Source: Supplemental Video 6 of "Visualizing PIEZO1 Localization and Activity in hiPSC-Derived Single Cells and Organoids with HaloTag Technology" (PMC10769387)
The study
The authors engineered human induced pluripotent stem cells so that both copies of the mechanically activated ion channel PIEZO1 carry a HaloTag at the cytosolic C-terminus, then image the channel in derived cells and organoids.

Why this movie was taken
To check what the calcium-sensitive label reports. Live stem-cell-derived endothelial cells carry JF646-BAPTA HaloTag ligand (greyscale), which brightens when calcium near it rises. TIRF microscopy images only a thin layer next to the coverslip. Three panels: left, PIEZO1-HaloTag, untreated ("Basal"); middle, PIEZO1-HaloTag Knockout; right, PIEZO1-HaloTag with 2 µM Yoda1, a chemical agonist of PIEZO1. The drawn white lines are not explained, but probably mark cell edges. Acquired at 100 fps; the printed clock runs 0.00 to 9.92 s over 240 frames (about 0.04 s per frame shown). Scale bar 10 µm.

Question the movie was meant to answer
How does the JF646-BAPTA signal compare, in amount, position and change over time, among the three conditions?

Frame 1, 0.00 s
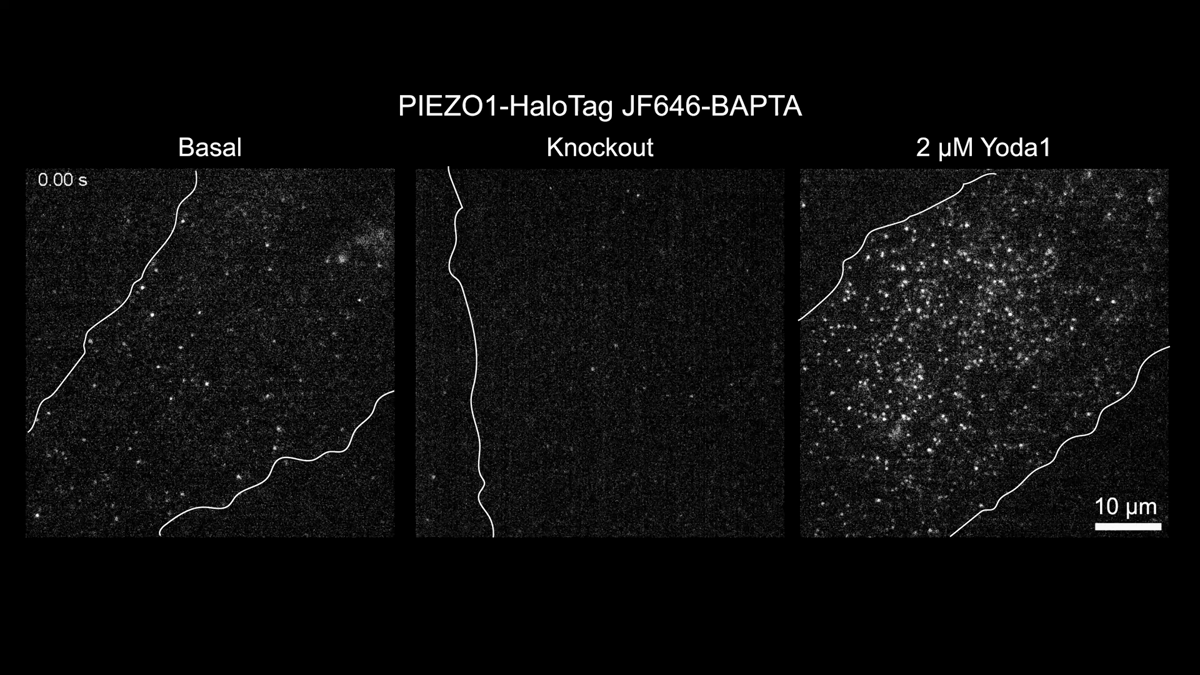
PIEZO1 is a trimeric channel in the plasma membrane that opens when the membrane is stretched and lets cations, including calcium, into the cell. Endothelial cells are known from other work to use it to sense blood flow and their own contractile forces. Here each subunit carries a HaloTag on its cytosolic end, placing JF646-BAPTA close to where calcium emerges from the pore, so a brightening spot should report local calcium and, by inference, channel opening. Yoda1 favours the open state, while the knockout shows what signal remains without the channel.

At the first time point, the Yoda1-treated cell already has hundreds of discrete puncta on its coverslip-facing side, densest beneath its middle and sparser toward its margins. The untreated cell has only scattered puncta, consistent with a small fraction of channels being active at rest, and a hazy patch that may be dye inside the cell. The knockout is nearly dark, with a few faint specks, so most puncta in the other cells probably depend on PIEZO1-HaloTag.

These are different cells, so differences in channel number or labelling could contribute to the contrast. One frame also cannot separate flickering channels from steadily bright ones; the following frames can test that.

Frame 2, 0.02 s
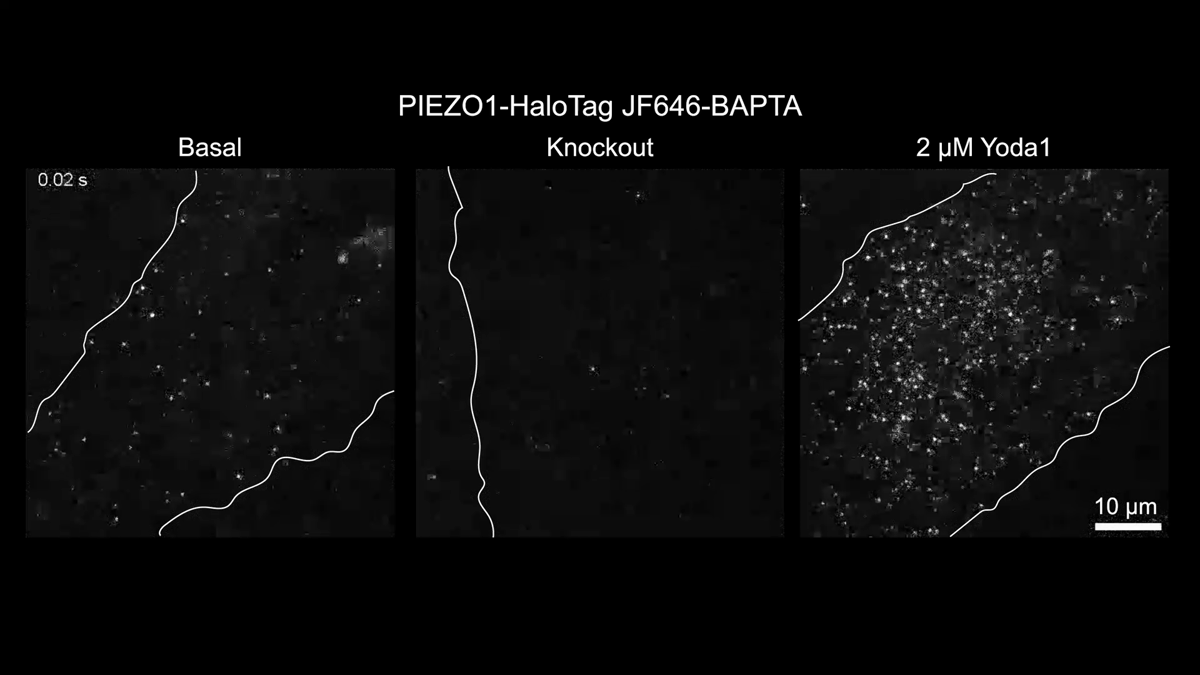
The channels show no clear change in activity over these 20 ms. In the Yoda1-treated cell, most of the brighter puncta stay in the same places, and so do many in the untreated cell. That makes them real, locally bright sites rather than camera noise. It fits channels, or small groups of channels, whose calcium signal lasts at least this long, but two time points cannot separate sustained opening from rapid reopening or a steady dye signal. Their stillness says little about anchoring, because a large membrane protein would probably diffuse less than a punctum's width in this time.

The knockout cell also keeps a few specks. Without PIEZO1-HaloTag, these probably come from residual dye or autofluorescence, so persistence alone does not identify a channel. The darker background and missing faint puncta reflect video compression, which removes weak detail in all three panels, so they should not be read as channels closing.

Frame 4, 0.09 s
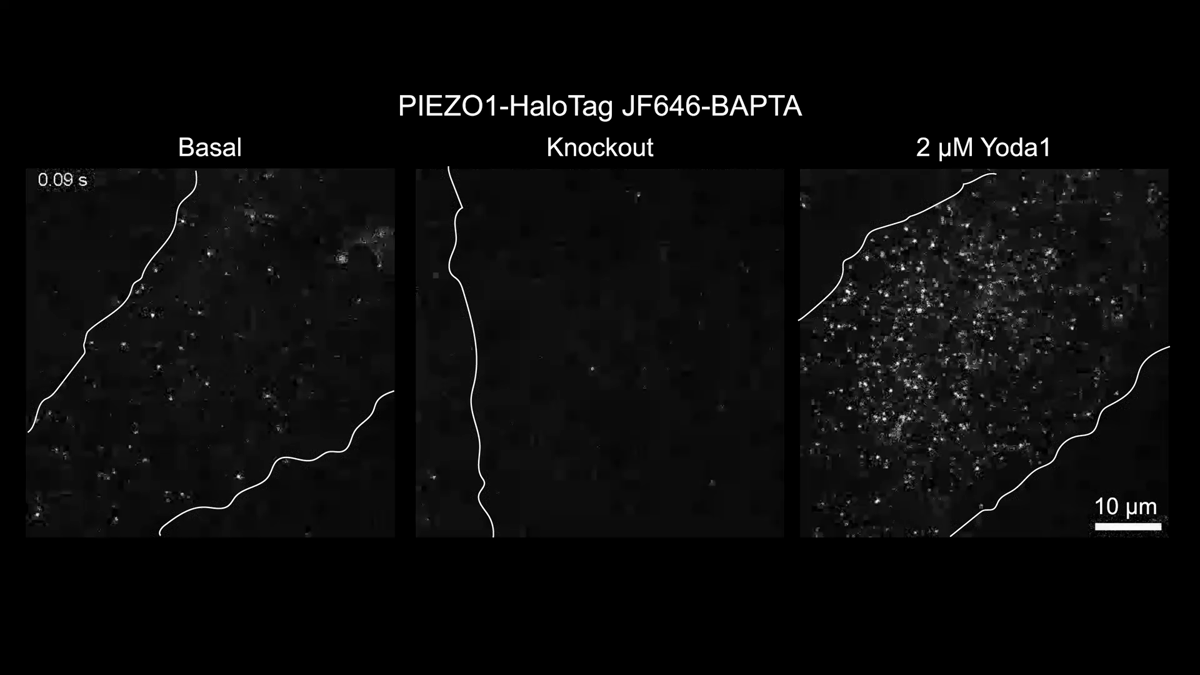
Individual sites now look less constant than the population, as expected if channels open and close independently rather than in one cell-wide wave. In the Yoda1-treated cell, some puncta persist over these 70 ms while others fade or appear, yet the dense central distribution remains. The untreated cell also keeps several puncta near its margin and interior; one site near its edge weakens, and another brightens and stays bright. PIEZO1 is probably too slow in the membrane for lateral movement to explain sites vanishing this fast, so gating is plausible.

It is not proven, though: dye blinking, small movements out of the TIRF layer, noise and compression could all do the same. The knockout shows why caution is needed, since a few of its specks persist and others come and go without PIEZO1-HaloTag. Its signal remains very sparse, so the difference among conditions holds even where single-site flicker is ambiguous.

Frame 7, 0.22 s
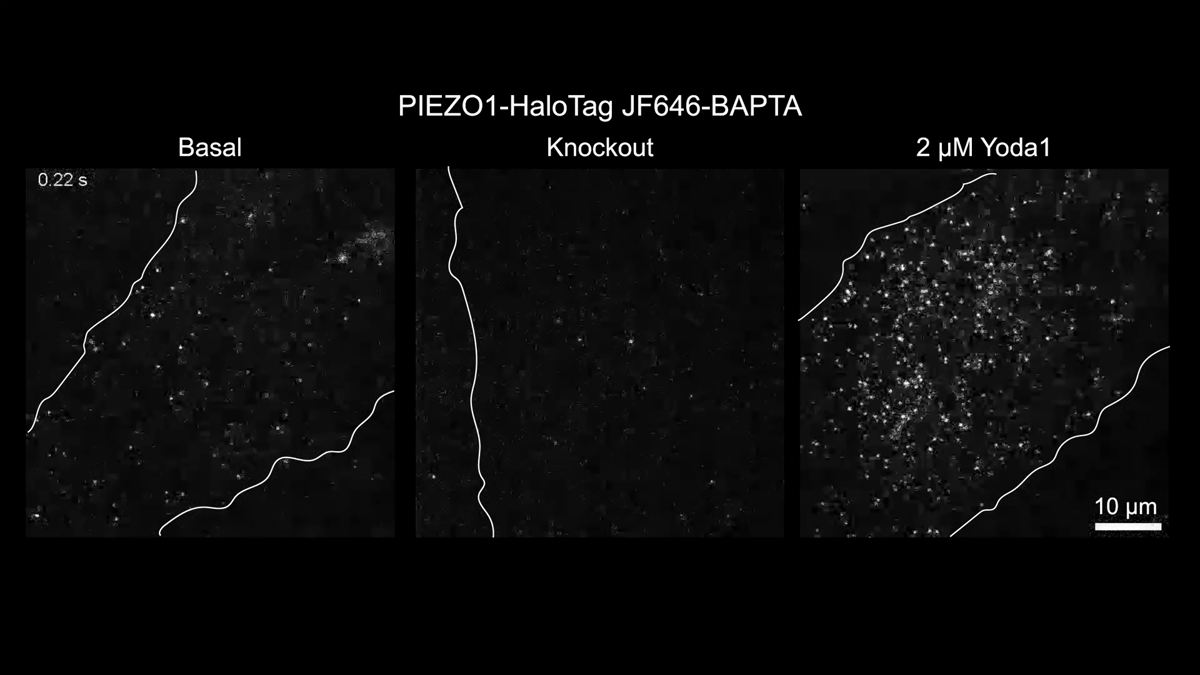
The channels keep their overall pattern while individual sites fluctuate, as expected if openings and closings roughly balance across the Yoda1-treated cell. Its dense central population neither grows nor collapses over these 130 ms, and no calcium wave crosses it. Some bright sites stay in place throughout while neighbours fade or strengthen. From other work, Yoda1 stabilises PIEZO1's open state and slows its inactivation, which could help explain the persistence, but the untreated cell also keeps several sites, so persistence is not unique to the agonist.

The elongated haze inside the treated cell and the patch in the untreated cell also remain. They could be dye in internal compartments or crowded labelled channels, and are poor evidence of single-channel opening.

In the knockout, one interior speck appears by 0.19 s and is still present at 0.22 s. Without PIEZO1-HaloTag, a background event can therefore last tens of milliseconds too, so the abundance of sites remains stronger evidence than any one site's timing.

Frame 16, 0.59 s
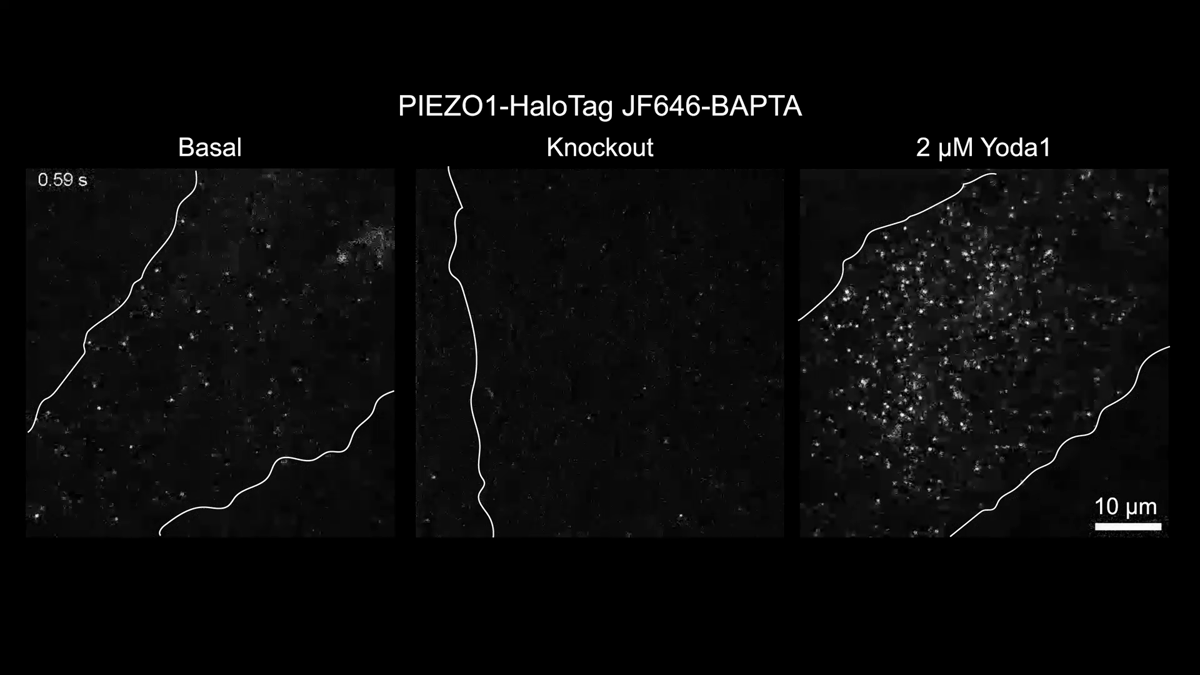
PIEZO1 activity in the Yoda1-treated cell looks like a sustained population state built from sites that turn over. Over these 370 ms its puncta stay abundant and densest under the cell's middle, while individual sites fade, strengthen or appear. Neighbours do not change together, which fits local gating better than a cell-wide calcium rise. The hazy regions look slightly weaker at the end, but not beyond their frame-to-frame variation.

The untreated cell keeps its sparse puncta, several at the same positions near its margin. PIEZO1 diffuses slowly in other studies, so even mobile channels would probably shift only a few tenths of a micrometre in this time; staying put still does not show anchoring.

In the knockout, the earlier interior speck lasts until about 0.39 s and is gone by 0.49 s, while a second, nearby, appears by 0.39 s and disappears by 0.55 s. Channel-independent signals, perhaps single dye molecules sticking and then leaving or bleaching, can therefore mimic openings of 100 ms or more, but they remain rare.

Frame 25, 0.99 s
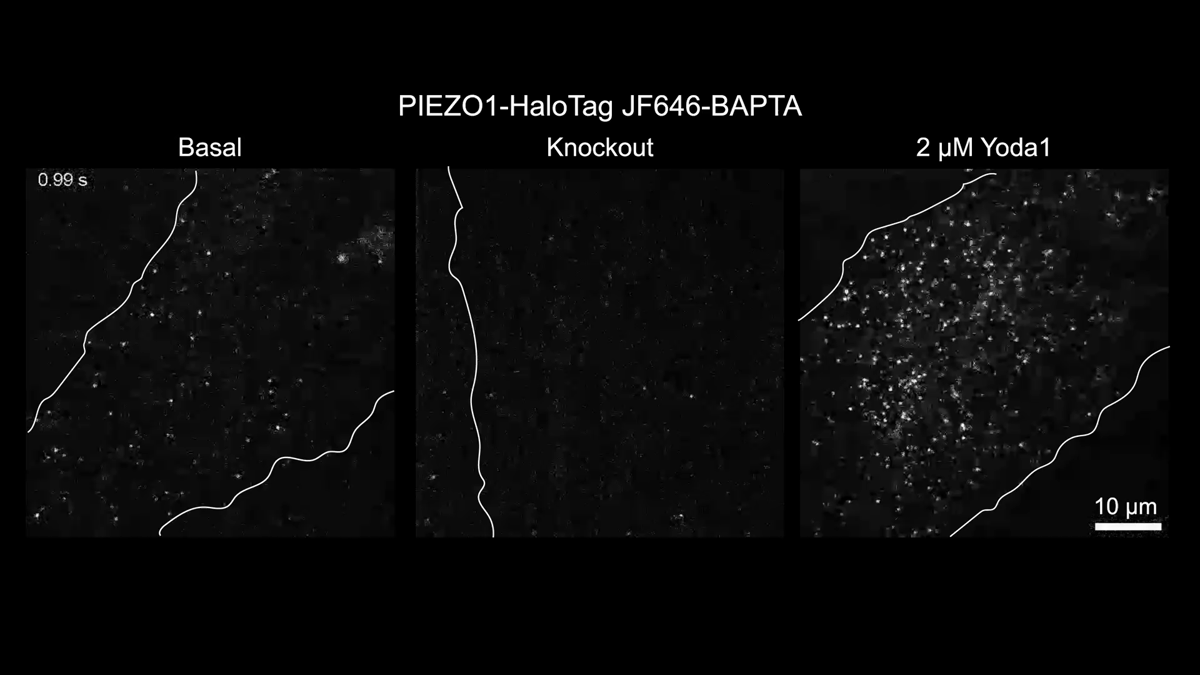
Over these 400 ms, PIEZO1 activity in the Yoda1-treated cell keeps its dense central population while individual sites strengthen, fade or hold, as expected if the agonist had acted before recording began. Bright puncta are slightly fewer on average than over the previous 400 ms, roughly 300 against 320 per frame. Specks in the knockout thin out too, so dye bleaching or compression explains this at least as well as channels closing.

The puncta also stay separate. Calcium is known to fall steeply within nanometres of an open pore, so a tethered sensor can report very local influx. JF646-BAPTA binds calcium with a Kd of about 150 nM, however, and on another channel, Orai1, it was estimated to keep 20-50% of its full brightness at resting calcium (PMC13192893). Closed channels could therefore add a steady component, larger if calcium is raised throughout the treated cell.

The untreated cell keeps its sparse sites, including a compact one beside the hazy patch. In the knockout, one interior speck remains throughout, so channel-independent signals can outlast the roughly 100 ms noted earlier. Long duration alone therefore cannot identify an open channel; abundance still separates the conditions best.

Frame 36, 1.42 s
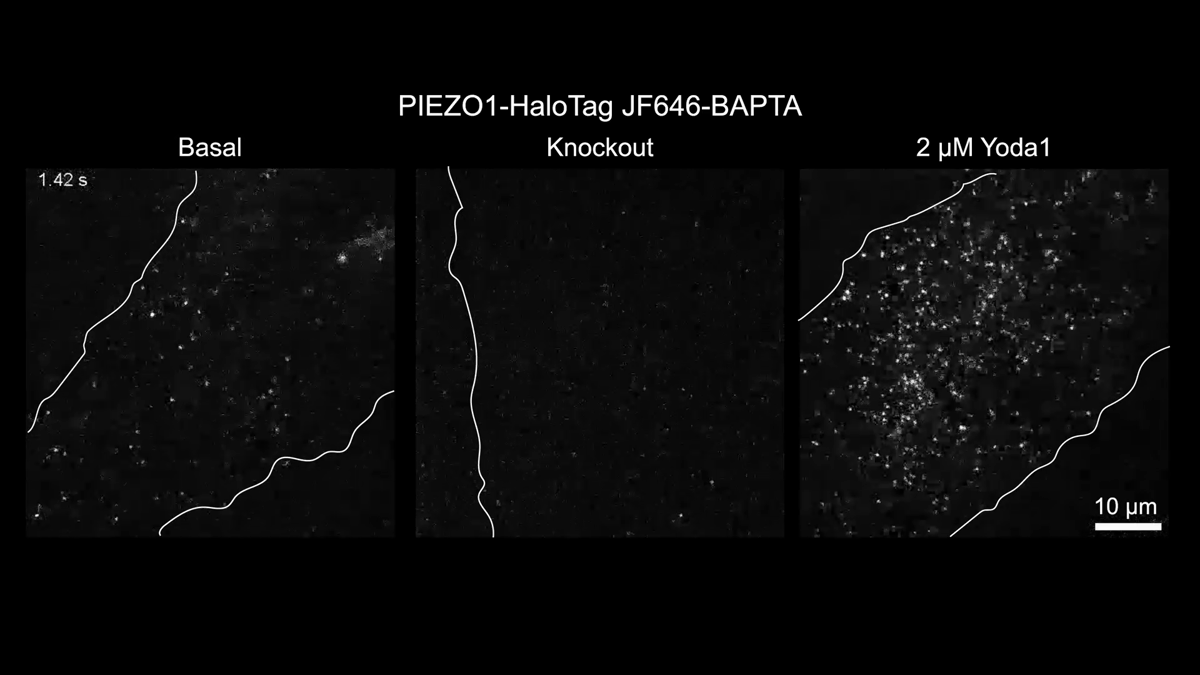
The untreated cell provides the clearest event of this interval: an interior site that was dark or barely visible at 0.99 s switches on by about 1.1 s and stays bright to 1.42 s. A channel opening in place, without agonist, would fit, as would a dye leaving a dark state or a labelled channel arriving. Other sparse sites, including the compact one beside the haze, persist.

PIEZO1 activity in the Yoda1-treated cell keeps its central distribution while sites turn over. One bright site at the edge of the dense region persists through 1.25 s, then is weak or absent at 1.35 and 1.42 s while nearby sites remain. That would fit local channel closure, but also bleaching of the dye. The lower central cluster looks fuller at the end, but its texture is also grainier from compression, so I would not infer new openings.

The knockout now offers a sharper warning: one speck is visible at 0.99, 1.15 and 1.42 s but not at some times between. Repeated on-off signals at one place can therefore occur without PIEZO1-HaloTag, probably through dye blinking or rebinding, or detection near the noise limit, so flicker alone cannot prove gating.

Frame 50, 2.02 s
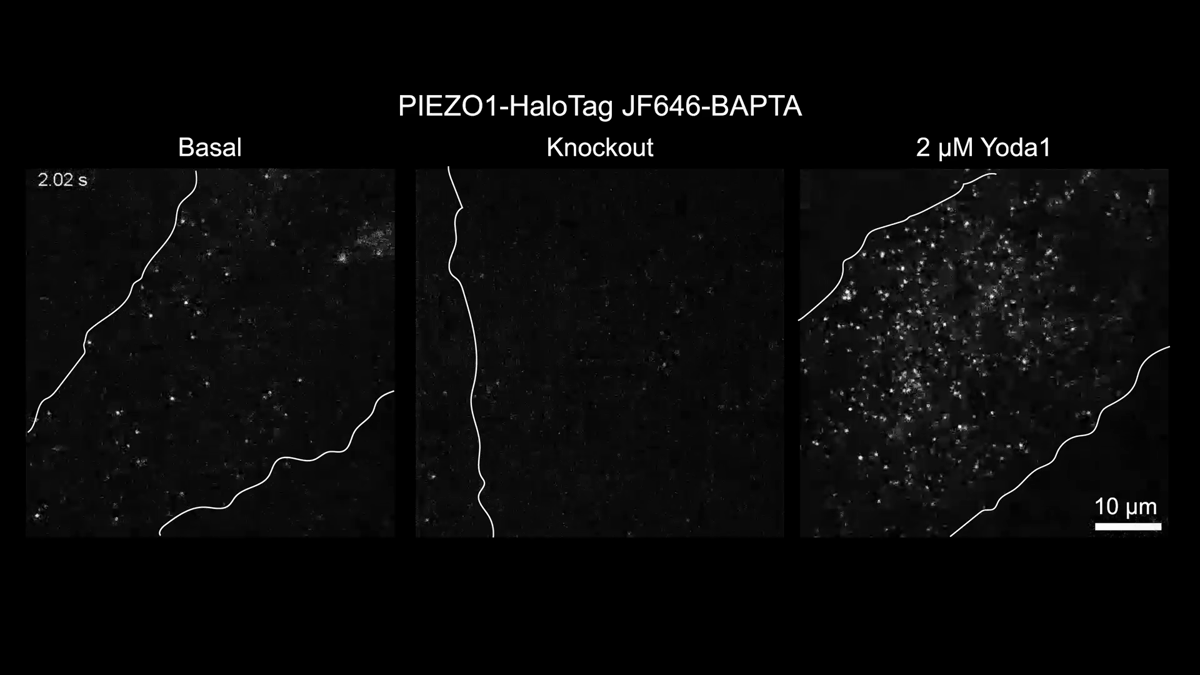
PIEZO1 activity in the Yoda1-treated cell keeps its dense central population for another 600 ms while individual sites continue to turn over. A compact group of bright sites just inside the cell's upper margin stays in place throughout, even though nearby puncta fade and strengthen. Several channels sitting close together could do this, because their summed signal would persist even as single members open and close, but a group of steadily bright dyes would look the same. Bright puncta now number about 290 per frame, some 15% fewer than at 0.2 s. Most of that loss came in the first second and knockout specks thinned as well, so bleaching or compression is a likelier cause than desensitisation.

The untreated cell keeps its sparse sites, again without a shared change.

In the knockout, one conspicuous interior speck is absent at 1.52 s, present at 1.65 and 1.72 s, and gone by 1.82 s, at the same place as the second speck noted near 0.5 s. PIEZO1-independent signals can therefore be bright and can recur at one place, so neither a single site's brightness nor its return identifies an open channel.

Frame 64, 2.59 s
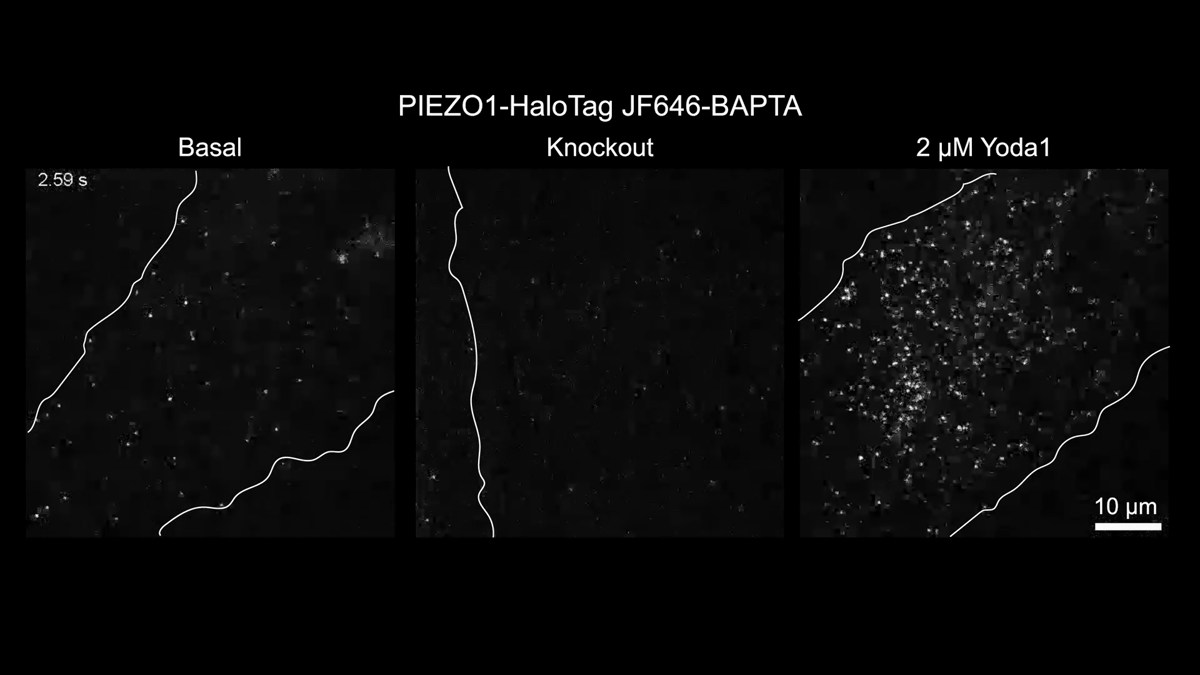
PIEZO1 activity in the Yoda1-treated cell remains near steady state over these 570 ms, with no wave or shared shutdown. The lower central cluster weakens at 2.52 s and looks dense again at 2.59 s, but this matches changes in video compression, so I would not read it as channels closing and reopening together.

A few isolated sites toward the lower margin are more informative, because they stay bright in place without crowded neighbours to confuse them. Each could be a long-open channel or a small group. A fully labelled trimer carries three dyes, so its signal could also outlast the blinking or bleaching of one. The movie shows a frame only about every 40 ms, so brief closures would be missed.

The untreated cell keeps its sparse sites, including the compact one beside the haze, while the knockout stays nearly dark. The ranking of the three conditions is unchanged.

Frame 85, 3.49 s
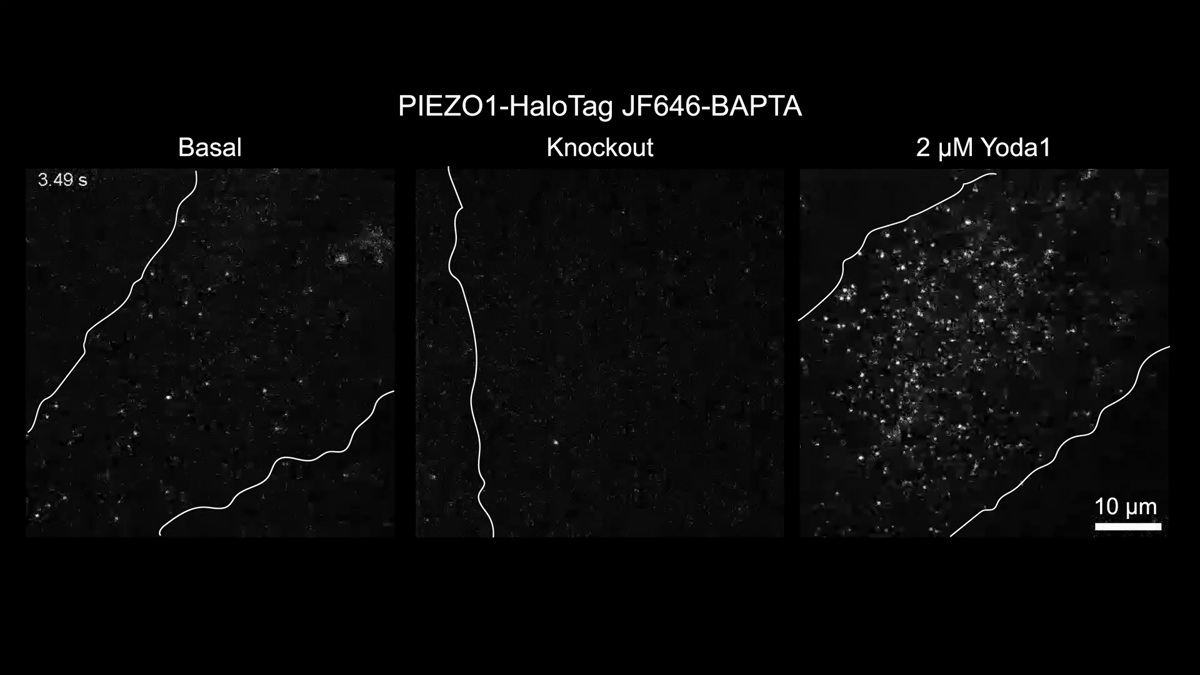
PIEZO1 activity in the Yoda1-treated cell stays near steady state over these 900 ms, with no sign that the agonist's effect is wearing off. The lower central cluster looks sparser at 3.49 s, but it was dense at 3.32 s, so this is within its usual variation and not a decline.

The compact group inside the upper margin adds something new: it stays in place while the relative brightness of its members changes. That favours several independently fluctuating emitters over one steady source, as expected for neighbouring channels gating separately, although dye blinking could contribute.

The untreated cell keeps its sparse sites. One interior site, bright at 3.19 and 3.32 s, is weak at 3.49 s, which could be closure or bleaching.

The knockout stays nearly dark until one conspicuous speck appears at 3.49 s, another reminder that a lone bright spot need not be PIEZO1.

